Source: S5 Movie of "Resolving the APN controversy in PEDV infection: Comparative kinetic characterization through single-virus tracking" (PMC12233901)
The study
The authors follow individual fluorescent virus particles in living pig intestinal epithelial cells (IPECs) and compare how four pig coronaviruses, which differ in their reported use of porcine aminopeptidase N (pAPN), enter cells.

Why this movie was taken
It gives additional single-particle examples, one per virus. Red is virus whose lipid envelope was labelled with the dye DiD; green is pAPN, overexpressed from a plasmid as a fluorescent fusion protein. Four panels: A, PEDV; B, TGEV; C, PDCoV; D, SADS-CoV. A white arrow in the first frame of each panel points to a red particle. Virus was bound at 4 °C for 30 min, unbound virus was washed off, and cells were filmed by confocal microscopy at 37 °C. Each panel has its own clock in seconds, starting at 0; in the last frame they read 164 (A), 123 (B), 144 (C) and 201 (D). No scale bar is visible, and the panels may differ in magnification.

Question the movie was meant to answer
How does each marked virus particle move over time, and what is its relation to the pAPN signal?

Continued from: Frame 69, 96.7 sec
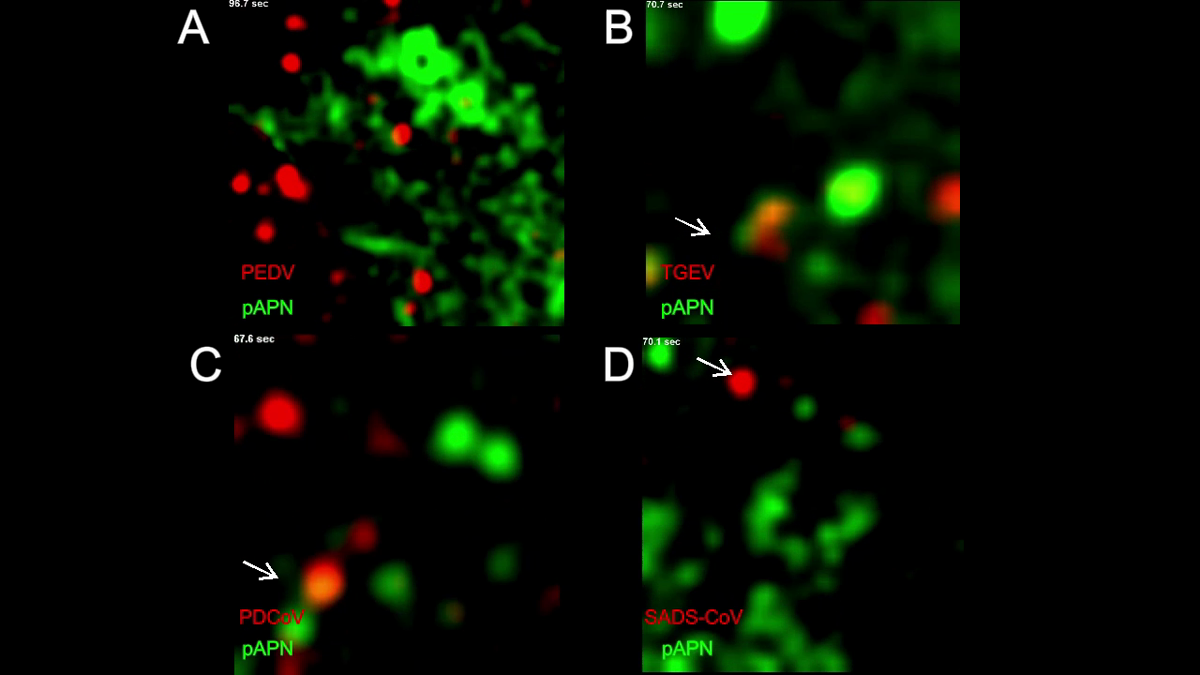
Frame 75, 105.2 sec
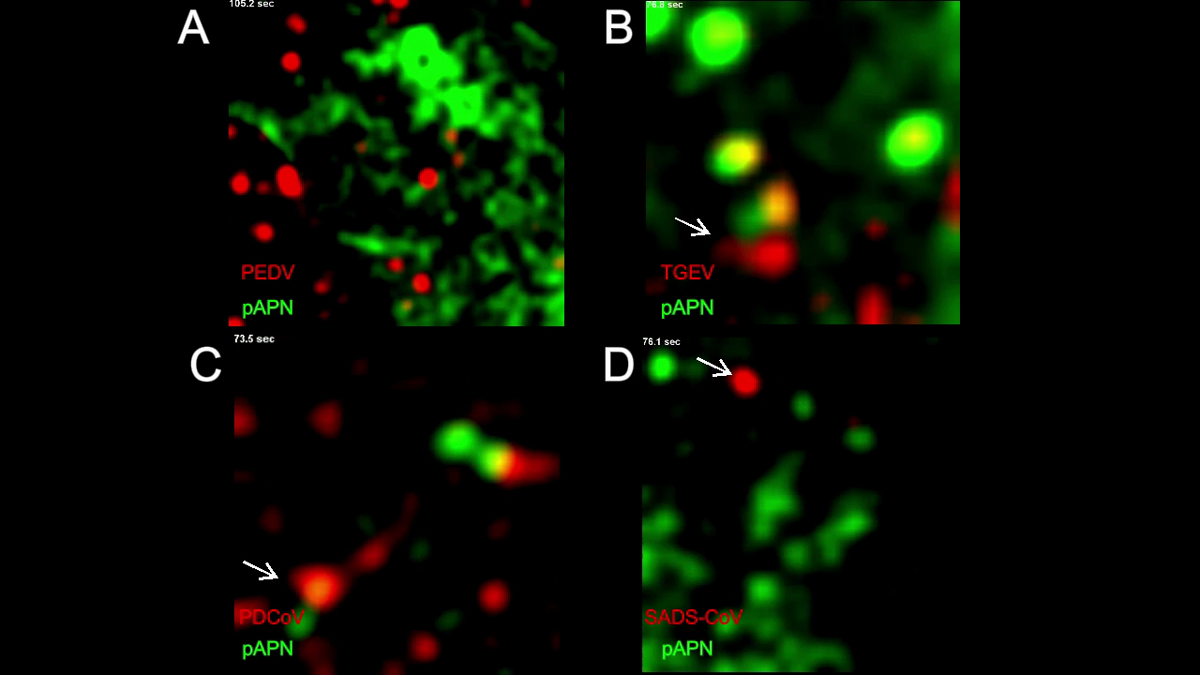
The marked PEDV virion now appears to undergo directed transport: it takes two successive steps in much the same direction, the second slightly longer, and moves into sparser pAPN mesh while neighbouring virions stay put. Such a run suggests a motor-driven carrier more than the trapped diffusion I offered before, although two steps cannot exclude diffusion. Only a trace of pAPN overlap remains, so bulk pAPN is not travelling with it.

TGEV's elongated DiD signal resolves by 76.8 s into a pAPN-positive body and a brighter, pAPN-poor one touching it. This probably reveals two neighbouring virions, though divided labelled membrane is possible. A second double-positive carrier approaches as the large one moves away, showing active traffic around a still-confined virion.

PDCoV keeps its overlap at 70.5 s, when several nearby pAPN spots fade, then loses some at 73.5 s as a DiD strand appears beside it. Elsewhere, a DiD structure touches and overlaps one pAPN lobe, perhaps by chance. Marked SADS-CoV remains nearly stationary and pAPN-negative.

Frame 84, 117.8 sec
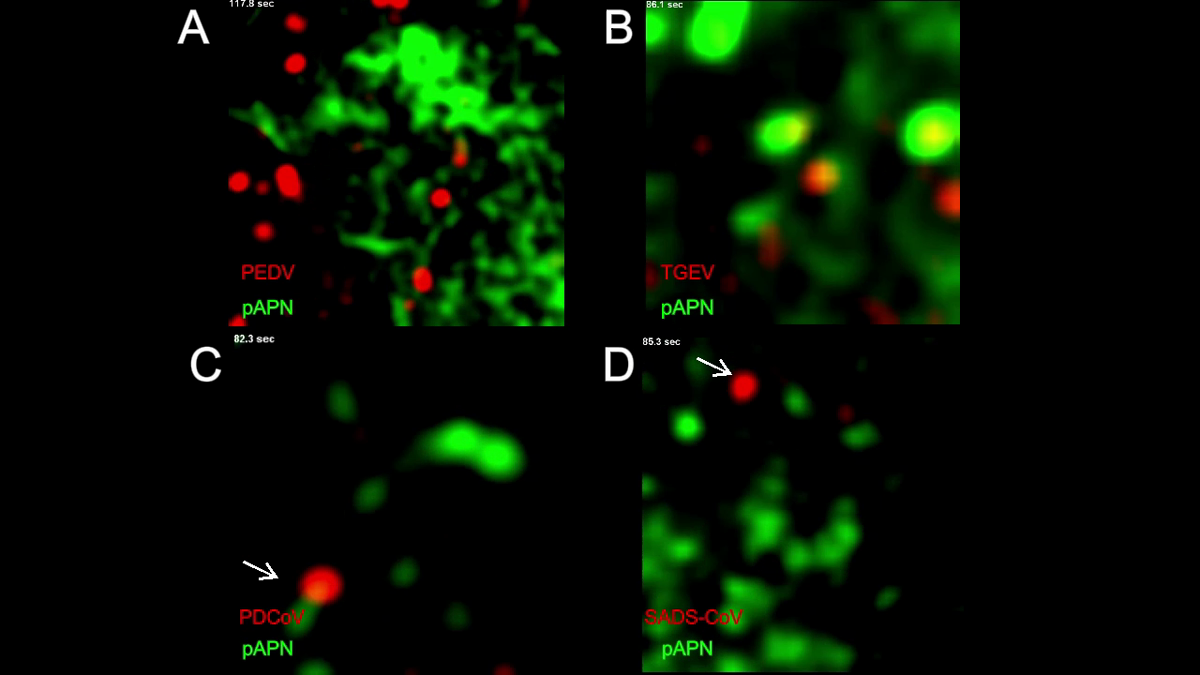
The pAPN-positive TGEV body, probably the marked virion, now breaks its confinement and steps away with pAPN. It holds its place through 83.0 s, then by 86.1 s has moved off from a pAPN body left behind, still double-positive. The neighbouring double-positive carrier moves the same way, farther, while the large carrier nearby barely shifts, so drift of the whole cell is unlikely; shared motor transport is plausible. The pAPN-poor DiD signal fades and faintly returns at its old site, supporting two separate particles, though which is the marked one is uncertain.

PEDV slows at 109.4 s, steps farther from the dense pAPN region by 113.6 s, then slows again without clear overlap: intermittent transport rather than one steady run.

PDCoV keeps pAPN at one edge. Its DiD strand shortens and disappears, and the DiD touching the pAPN lobe withdraws, favouring brief encounters.

A mobile pAPN body travels past marked SADS-CoV without touching it; the virion stays nearly stationary and pAPN-negative.

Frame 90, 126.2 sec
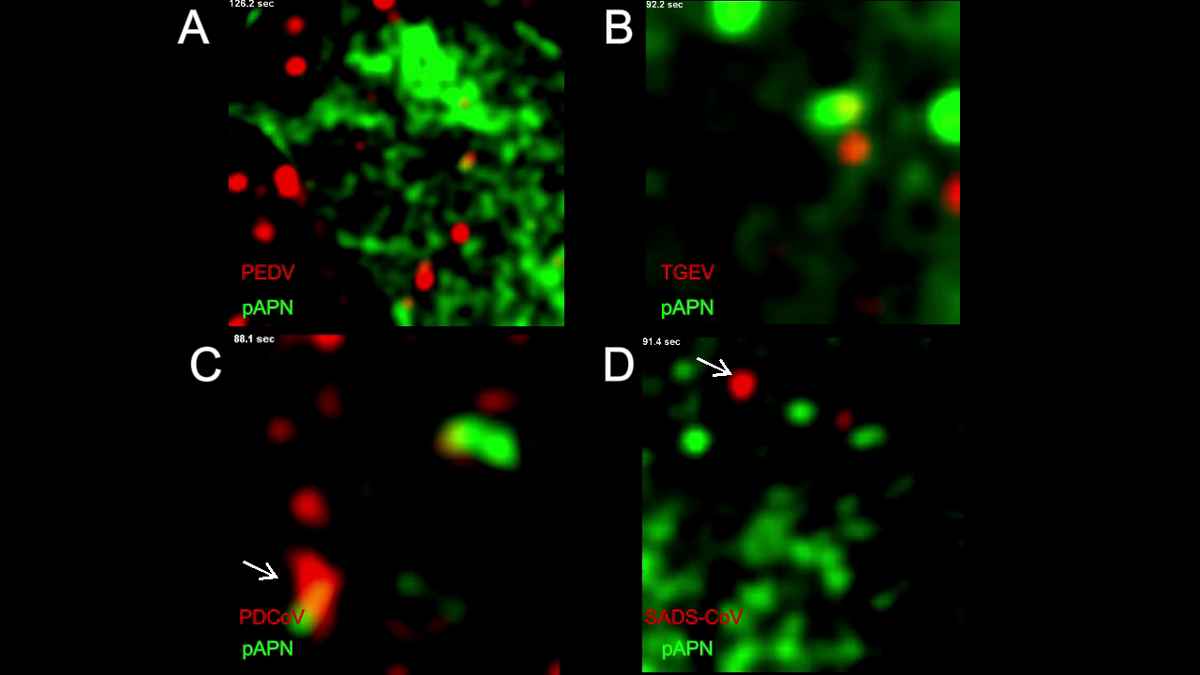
Directed transport of the marked PEDV virion resumes: it takes two steps farther from the dense pAPN region, the second longer, while nearby virions barely move. It overlaps pAPN at 122.0 s but not clearly at 126.2 s. It probably crossed a pAPN-rich patch, since the pAPN does not move on with it.

The moving TGEV virion runs fast to 89.1 s, then slows. A local pAPN peak moves with it at undiminished strength to 89.1 s and weakens only at 92.2 s, which supports transport in a pAPN-containing carrier. Its double-positive neighbour jumps ahead and stalls, so the two nearly touch by 92.2 s, perhaps on a shared track. Other bodies shift the same way but less, so some cell movement may contribute.

PDCoV loses nearly all pAPN overlap at 85.2 s, as its DiD signal becomes broad beside a pAPN body, then overlaps it strongly at 88.1 s as an elongated signal, suggesting crowded particles or labelled membrane. DiD again overlaps the nearby pAPN lobe. Many DiD signals return together after 82.3 s, which matches the recurring dropouts, so I read the earlier withdrawal too readily as a brief encounter.

Marked SADS-CoV stays still and pAPN-negative.

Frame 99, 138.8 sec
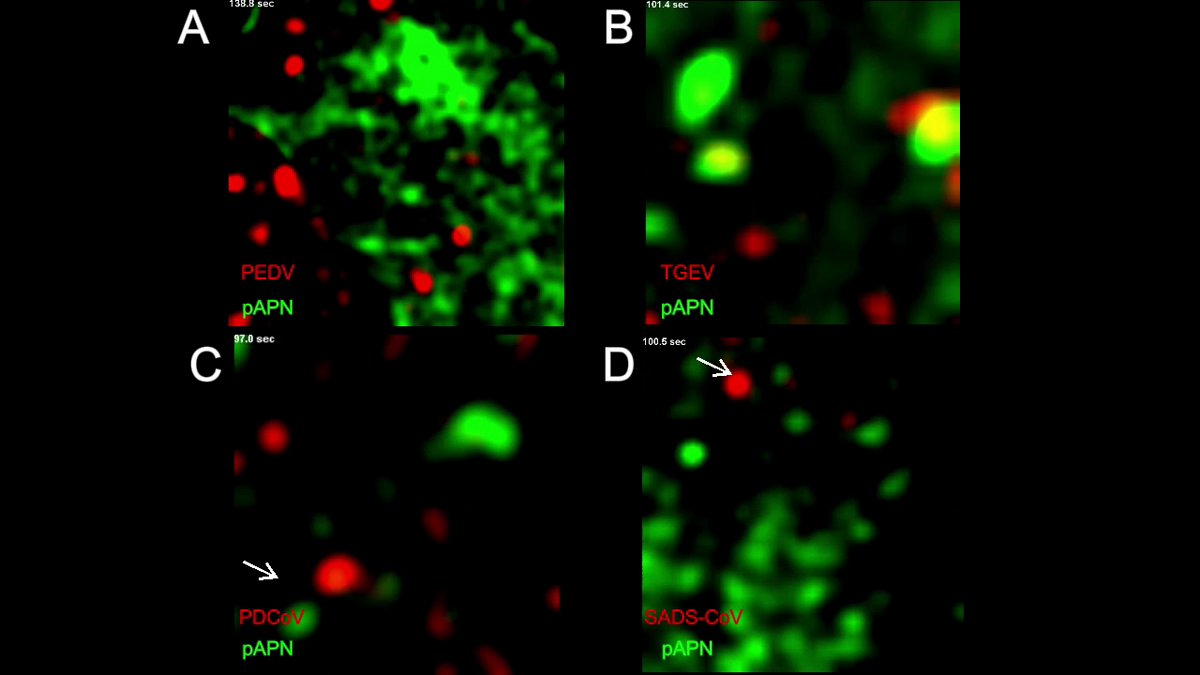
The TGEV virion swaps pAPN neighbours. Its DiD signal dims at 95.3 s while its pAPN overlap strengthens; by 98.4 s virion and double-positive carrier have moved apart in opposite directions, which argues against the shared track I suggested. By 101.4 s the carrier has run far off and the virion is no longer separate. The large pAPN body it headed toward now carries strong DiD, with more against its side, so the virion has probably docked or merged, although other DiD signals also appear and a focus change could have revealed existing cargo. Pale-pAPN DiD near the old site brightens again, so the marked virion's identity remains uncertain.

PDCoV's broad DiD signal resolves into two bodies at 91.1 s, the larger touching pAPN. By 97.0 s the main DiD body has moved clear, leaving pAPN behind, which weakens my case for lasting association.

PEDV pauses: the bright virions beyond the dense pAPN region barely move, as expected between transport runs. Marked SADS-CoV shifts only slightly and stays pAPN-negative.

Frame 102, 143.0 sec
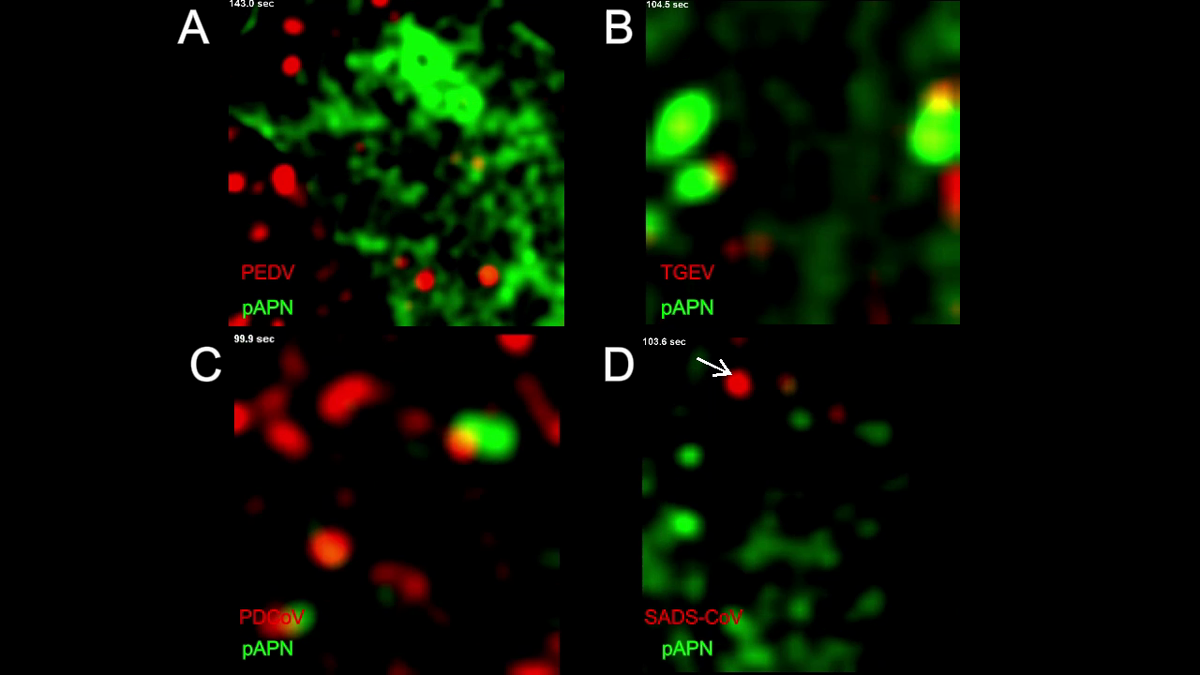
The PEDV pause ends: a bright virion, probably the marked one, makes a long step of about two of its own widths farther from the dense pAPN region while the virion beside it barely moves. Faint pAPN overlies it before and after, but no more than in the surrounding mesh, so this is not evidence for a pAPN-containing carrier.

Two pAPN carriers near TGEV shift the same way. The smaller, double-positive one now shows DiD mainly at its trailing edge, as if the virion clings to one side, although delay between channels could offset a moving body. DiD on the large carrier I proposed as the virion's destination is now concentrated at one edge, favouring docking over complete merging. pAPN-poor DiD near the old site dims.

PDCoV's main DiD body moves on from the pAPN body it had touched, which stays at the old site, and now overlaps a different, smaller and fainter pAPN spot. It has probably exchanged one pAPN neighbour for another. DiD again touches the separate pAPN lobe, but signals return widely, as after earlier dropouts.

Marked SADS-CoV stays put and pAPN-negative as much of the pAPN below dims; a faint unmarked particle nearby overlaps pAPN.

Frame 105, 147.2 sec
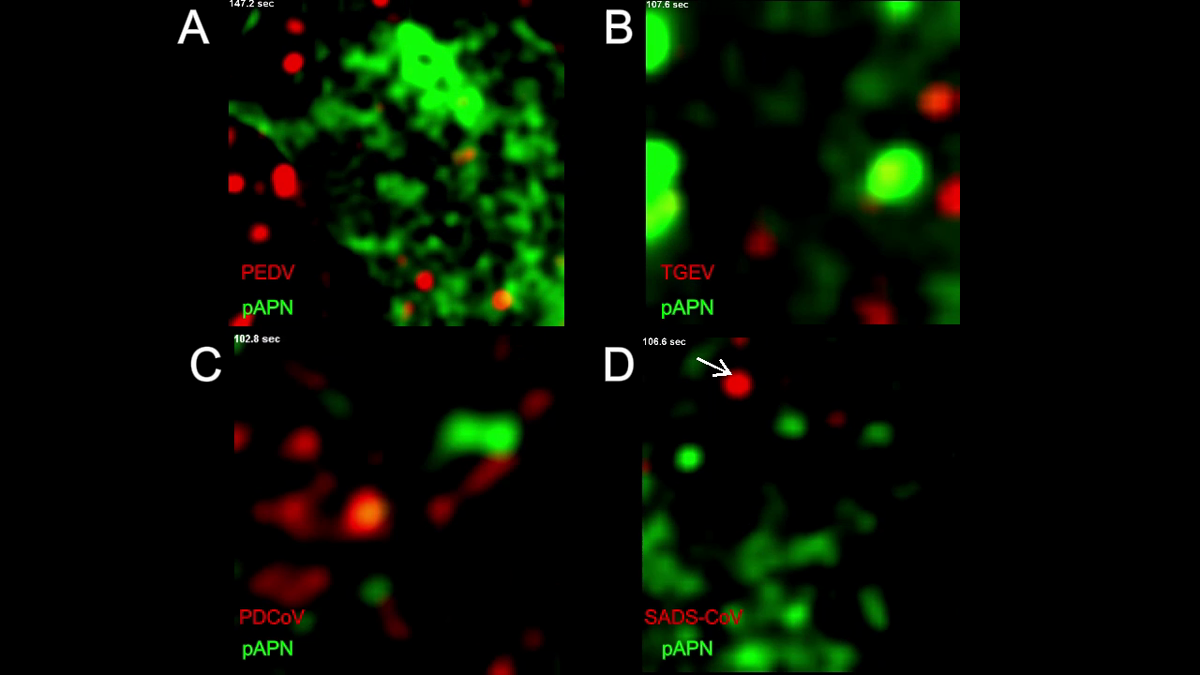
A TGEV virion and a large pAPN carrier now part. By 107.6 s the carrier has moved off, keeping DiD inside it, while a compact DiD body with only weak pAPN remains near where it was attached. I proposed docking, but this contact was brief, and the DiD left inside the carrier may be another virion. Carrier identity is uncertain after such large moves. The two carriers at the other side have probably shifted farther the same way, their DiD now overlapping pAPN more fully.

The probable marked PEDV virion takes another, shorter step away from the dense pAPN region while its neighbour stays still. Its pAPN overlap looks clearer than before, but pAPN around it is equally strong, so the virion has probably entered a denser mesh rather than brought pAPN with it.

PDCoV's main DiD body shifts by more than its own width together with its small pAPN spot while the larger pAPN lobe stays put, strengthening joint movement. The DiD at that lobe's edge is gone.

Marked SADS-CoV remains stationary and pAPN-negative; the unmarked particle that overlapped pAPN is no longer detectable.

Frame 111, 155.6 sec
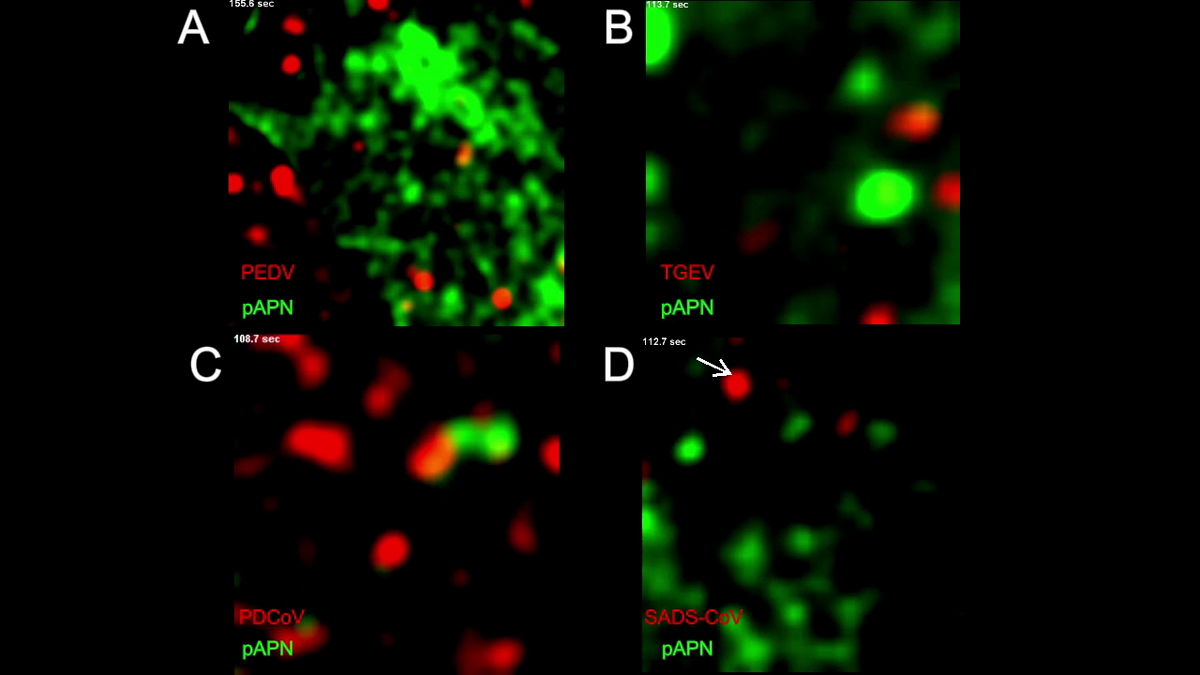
PDCoV's main virion now travels with its pAPN: the double-positive body takes two steps in the same direction through 105.8 and 108.7 s, ending against the larger pAPN lobe, which stays put and briefly extends toward it. Joint movement over a clear distance supports a shared carrier better than any earlier overlap. The final contact suggests docking, not proven fusion. Most other DiD signals drop out at 105.8 s and return brightly, on the recurring schedule, so identity at the last step is slightly uncertain.

The compact TGEV virion left by the large carrier gains clearer pAPN by 110.7 s, then moves and elongates with pAPN toward its trailing end, so "only weak pAPN" did not last. The large carrier backs off and partly returns, its DiD fading. The two opposite carriers largely leave view.

The probable marked PEDV virion pauses, keeping faint pAPN overlap. Marked SADS-CoV remains still and pAPN-negative; an unmarked particle shifts slightly between pAPN spots without overlapping them.

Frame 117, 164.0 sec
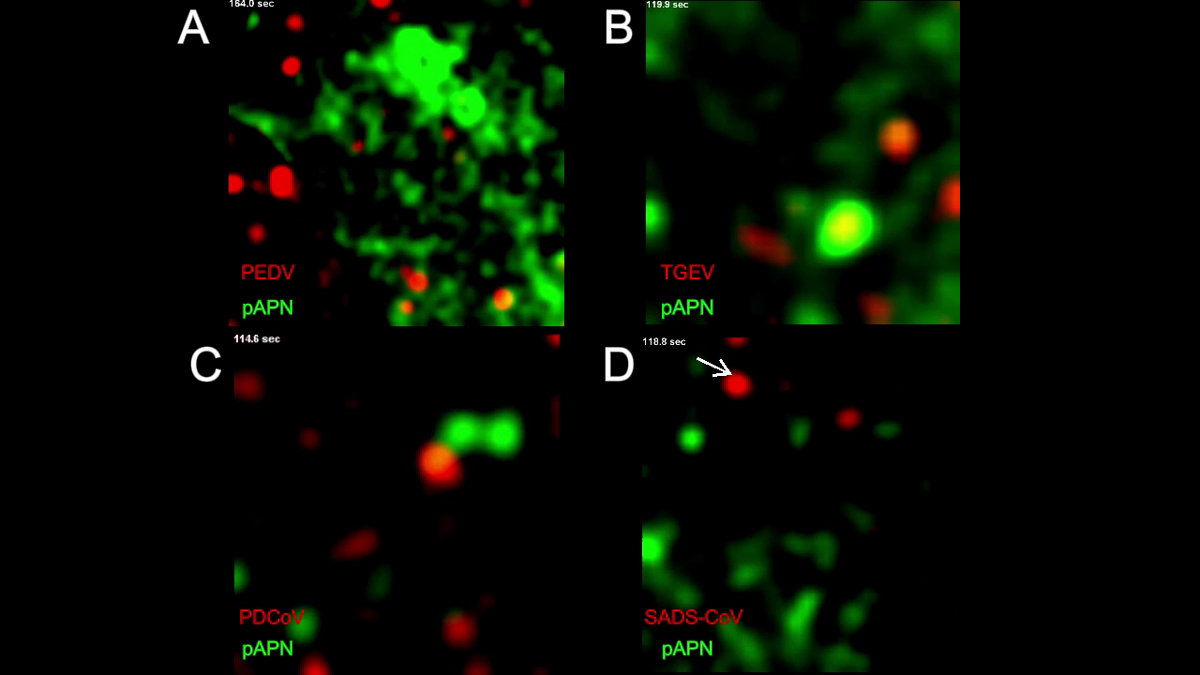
PDCoV's docking with the larger pAPN body looks like contact without completed fusion. At 111.6 s strong DiD signal spreads into the pAPN beside the virion, as if their membranes or contents were joining. By 114.6 s that pAPN has resolved into two touching lobes with no detectable DiD, while the virion remains compact against them and keeps its own pAPN. Other DiD signals also dim, so focus may exaggerate the separation.

The double-positive TGEV virion becomes rounder and shifts in small steps with its pAPN, supporting a shared carrier. The large pAPN carrier nearby holds still until 116.8 s, then moves away with bright central DiD, so its earlier fading was not cargo loss.

Beyond PEDV's dense pAPN region, the bright virions barely move and partly overlap pAPN, so the probable marked one is still paused. A separate double-positive PEDV body near the dense region weakens by 164.0 s.

Marked SADS-CoV stays still and pAPN-negative while pAPN compartments reshape.

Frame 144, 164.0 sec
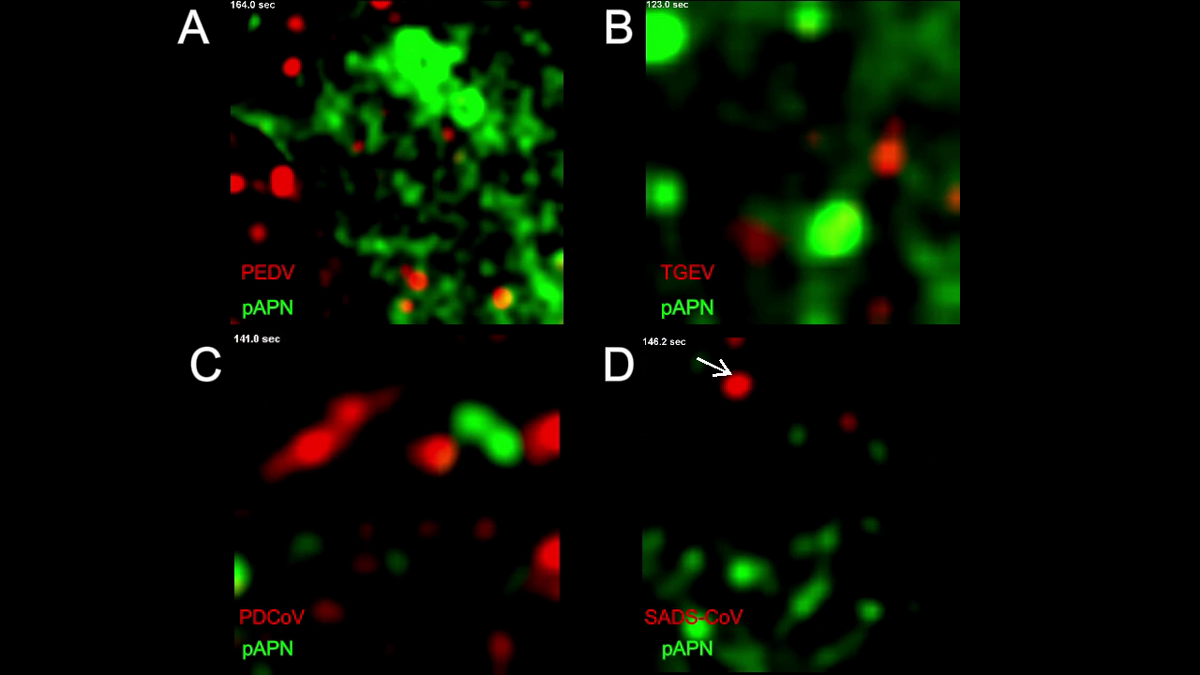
The PDCoV virion stays docked beside the two-lobed pAPN body from 114.6 to 135.1 s without visibly merging, which points to stable tethering or adjoining compartments more than a chance touch. The lobes pivot and the virion shifts only slightly. Its own pAPN overlap rises at 123.4 s, when a pAPN bridge joins them, is strong again at 132.2 s, then falls sharply by 135.1 s. At 138.1 s the virion's DiD is undetectable while a pAPN extension reaches its site, and by 141.0 s a compact DiD body is back there with pAPN only at the edge facing the lobes. Other DiD signals are bright during this gap, so a general detection failure is unlikely; the virion probably left focus briefly, since fusion would not readily restore the same compact signal. DiD returns briefly to the far lobe at 123.4 s, but other DiD signals brighten then too, so transfer of virus membrane is not shown.

The TGEV virion makes one small step to 123.0 s, losing some pAPN overlap and gaining a short DiD tail. The large carrier keeps its pAPN while its DiD weakens.

Marked SADS-CoV stays still and pAPN-negative, although a nearby pAPN spot vanishes and the pAPN compartments below dim and reform. PEDV and then TGEV recordings have ended, so their stillness is not biological.

